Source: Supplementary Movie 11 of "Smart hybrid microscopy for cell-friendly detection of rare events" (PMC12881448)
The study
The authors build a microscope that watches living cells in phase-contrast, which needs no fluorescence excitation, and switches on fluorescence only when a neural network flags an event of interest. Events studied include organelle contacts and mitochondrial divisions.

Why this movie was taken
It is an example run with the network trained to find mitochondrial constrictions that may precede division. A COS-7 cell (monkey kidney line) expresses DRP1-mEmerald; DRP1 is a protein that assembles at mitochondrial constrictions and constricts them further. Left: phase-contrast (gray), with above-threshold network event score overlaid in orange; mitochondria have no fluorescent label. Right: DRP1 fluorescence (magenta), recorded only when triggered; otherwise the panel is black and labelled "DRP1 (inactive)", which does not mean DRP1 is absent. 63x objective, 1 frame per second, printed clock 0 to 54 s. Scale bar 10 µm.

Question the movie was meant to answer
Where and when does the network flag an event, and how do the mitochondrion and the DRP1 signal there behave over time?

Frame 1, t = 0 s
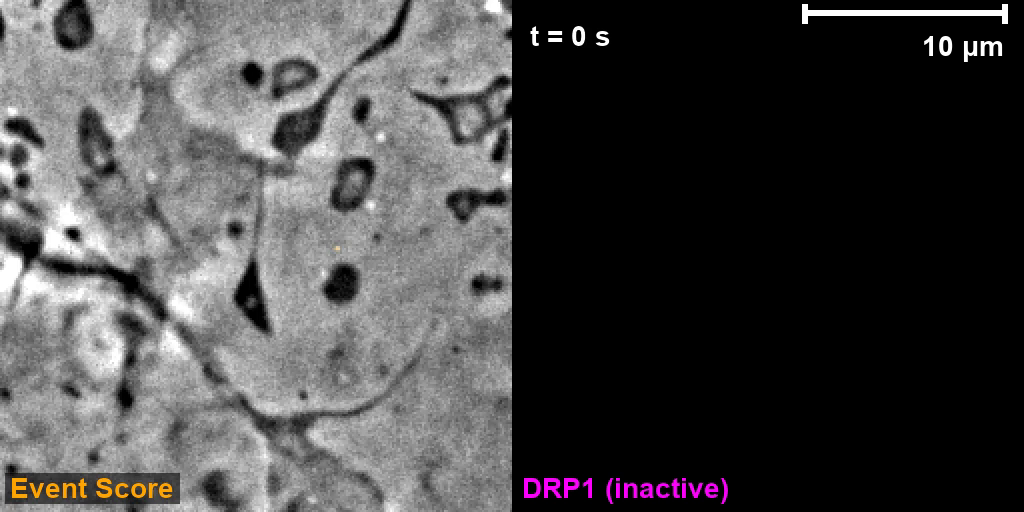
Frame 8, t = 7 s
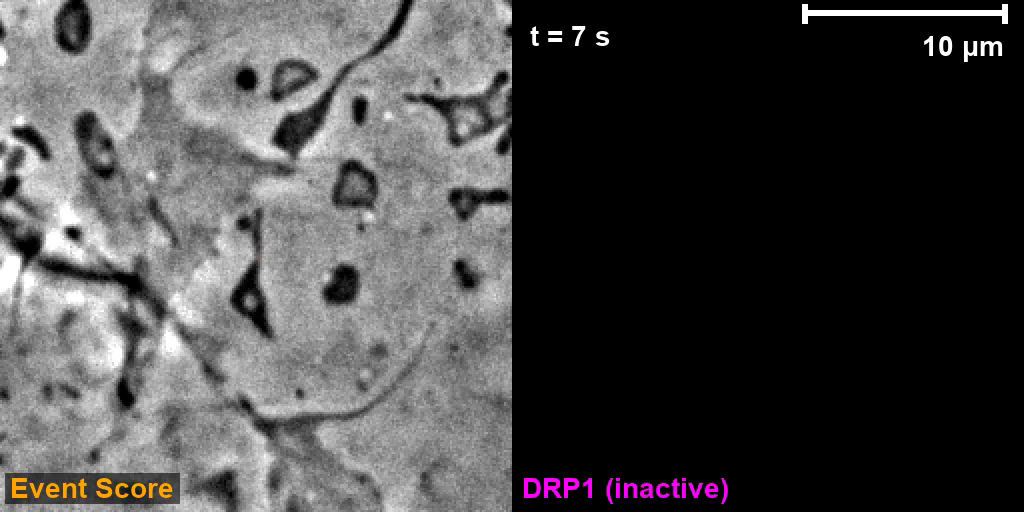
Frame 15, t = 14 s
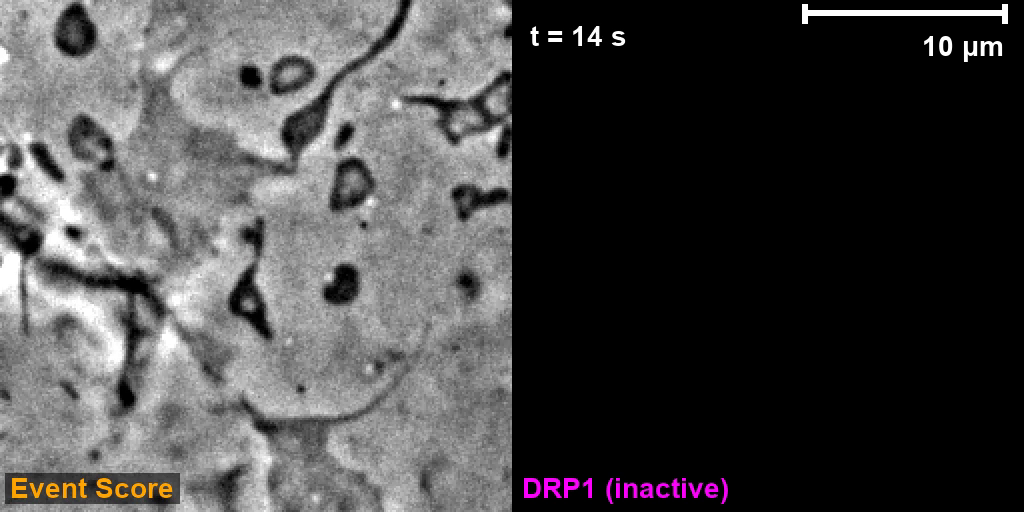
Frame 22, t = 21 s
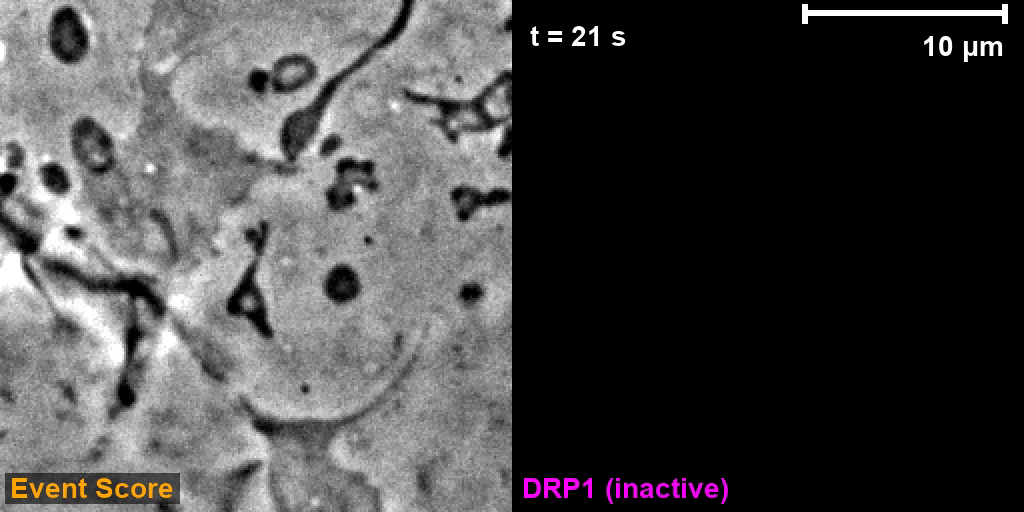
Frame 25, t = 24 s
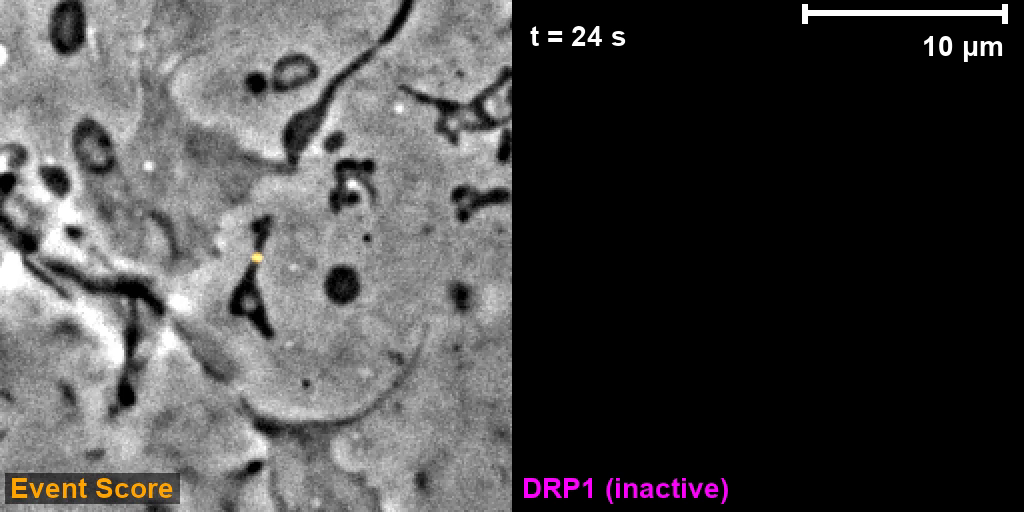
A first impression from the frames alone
A neck that resists refilling during recoil and later becomes the division site. Seen: as the long thread recoils in the first seconds, the outer stalk thickens but its base stays thin. That spot is scored at 8–11 s and 23–24 s, carries DRP1 from the first fluorescence frame (25 s) and parts at about 37 s. Inference: the site was probably specified during or before recoil, up to ~30 s before division, by ER, actin, early DRP1 or stiffer membrane. A tubule could thus inherit its fission site from a pulling event. Known: ER and actin can preconstrict mitochondria before DRP1 acts. The first flag did not start fluorescence, so DRP1 recruitment was missed.

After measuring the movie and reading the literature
A recoiling mitochondrial tail divides at its neck
In one mitochondrion a thin tail recoiled and fattened while its attachment point stayed thin, and about half a minute later, with the division protein DRP1 on it, that point was where the mitochondrion split.

What cannot be tested comes first: DRP1 was not imaged before 25 s, ER and actin never, and nobody pulled or released this tail. The cause of the thin neck is therefore open, and everything below concerns one event. None of the five other movies opened contains a comparable recoil.

At the start a wedge-shaped mitochondrion carries a thread at least 4 µm long. Within about twelve seconds the thread shortens to half and the remaining stalk becomes two to three times darker, a proxy for thickness. Its attachment to the wedge does not follow. From about 8 s the thinnest point stays within about 0.1 µm, and between 12 and 22 s, the first reader's own test interval, it neither refills nor moves (about 500-550 against 1,300-1,500 in the stalk). Both groups of network flags fall on it. DRP1 is there when fluorescence starts and the split occurs there at 36-37 s, leaving small DRP1 spots on both ends. The observation is confirmed.

Several measurements limit the interpretation. At 0-2 s the rows that become the neck were thicker than the thread, so the neck did not demonstrably exist before recoil; it emerges at about 4-8 s. At 25 s the wedge's opposite tip, which did not divide, carried an equally bright DRP1 spot. The neck's later gain is clear relative to that tip, but modest in raw brightness (97 to 111). The neck did not measurably narrow as DRP1 stayed, although it is below optical resolution. From 25 s the stalk itself thins, weakening the contrast.

One suggestive result is that stalk content and wedge content both stay roughly constant during recoil, as if material remained above the neck instead of draining into the body. Phase-contrast is only a rough measure of mass.

In other movies, sites flagged long before dividing occur in 2 of 5, but long-flagged sites that did not divide there occur in 3 of 5. A lasting constriction permits division without deciding it.

The source paper shows this division and its DRP1 in Fig. 3f, from the second flag on; the recoil and first flag are absent from the figure and from the passages I read. The nearest known work is tail-autotomy fission, where tubules in the same cell type divide at the body-tubule junction about half the time with DRP1 and ER present. This event fits that class. What remains new is a descriptive detail: partial retraction with an unfilled neck, then division at that neck. That recoil chose the site is unproven.

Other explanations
(a) ER or early DRP1 collar holding the neck while the stalk refilled. For: DRP1 present when first imaged; ER wraps such junctions in PMC10998583. Against: nothing imaged before 25 s; the DRP1 spot was then no brighter than the non-dividing tip's. About 35%. 
(b) Passive shape: a cone-to-tube junction with slow flow, material piling up in the shortening stalk, DRP1/MFF then favouring a narrow place. For: stalk and wedge contents both roughly constant; neck calibre simply unchanged. Against: calibre is below the optical limit, so active narrowing could be hidden. About 40%. 
(c) Recoil irrelevant, ordinary independent DRP1 recruitment. For: movie 7 divides at a long-flagged site without recoil; one event only. Against: coincidence of the unfilled point and the split. About 20%. 
(d) Phase halo of the wedge. For: sub-resolution width beside a dark body. Against: the contrast arises during recoil at a fixed place, DRP1 sits there and it parts there. About 5%. 
The shares are judgement.

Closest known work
PMC10998583 (opened, passages), nearest: COS-7 tail-autotomy fission. Same: thin tubule on a bulky body, division at the junction, DRP1 focus there, tensile force. Differs: the passages read score tubules as dividing or retrieved and do not describe partial retraction with a thickened stalk and unfilled neck, then division there. That detail is all that is left as new. 
PMC5679753 (opened, passages): mechanically constricted sites recruit DRP1 and divide within about 1-5 min; MFF proposed to sense narrow mitochondria; without DRP1 they recover. Same: a narrowed site becomes the fission site. Differs: collision or AFM force, not a recoiling tail. 
PMC5576516 (abstract only): scaffold friction on pulled tubes causes scission; not mitochondria. 
PMC7478960 (abstract only): KIF5B-driven mitochondrial tubulation.

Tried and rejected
Neck already thin at its final position at 0-2 s: came out against (682 vs 455 for the thread). DRP1 unique to the future site at 25 s: rejected (equal at the tip). A doubling of DRP1: holds only after background subtraction (61 to 111); raw 97 to 111, and the background clips to zero after about 32 s. DRP1-driven visible narrowing before the split: not detected. Persistent flag predicts division: fails in movie 10 (lower mitochondrion flagged at a kink on and off for 18 s, broke elsewhere), movie 8 (flagged beside a droplet at 22-34 s, broke at an earlier-flagged site) and movie 12 (flagged site stayed joined). Halo, drift, repeated frames: unlikely. Stalk integral rises to 53,000 by 25 s, probably because a droplet overlaps, and drops in mistracked frames (14, 19, 21 s). Flagged frames were not used for neck values because the overlay covers the neck. Tests that could not be run: DRP1 before 25 s, ER, actin, pull-and-release, DRP1 knockdown.

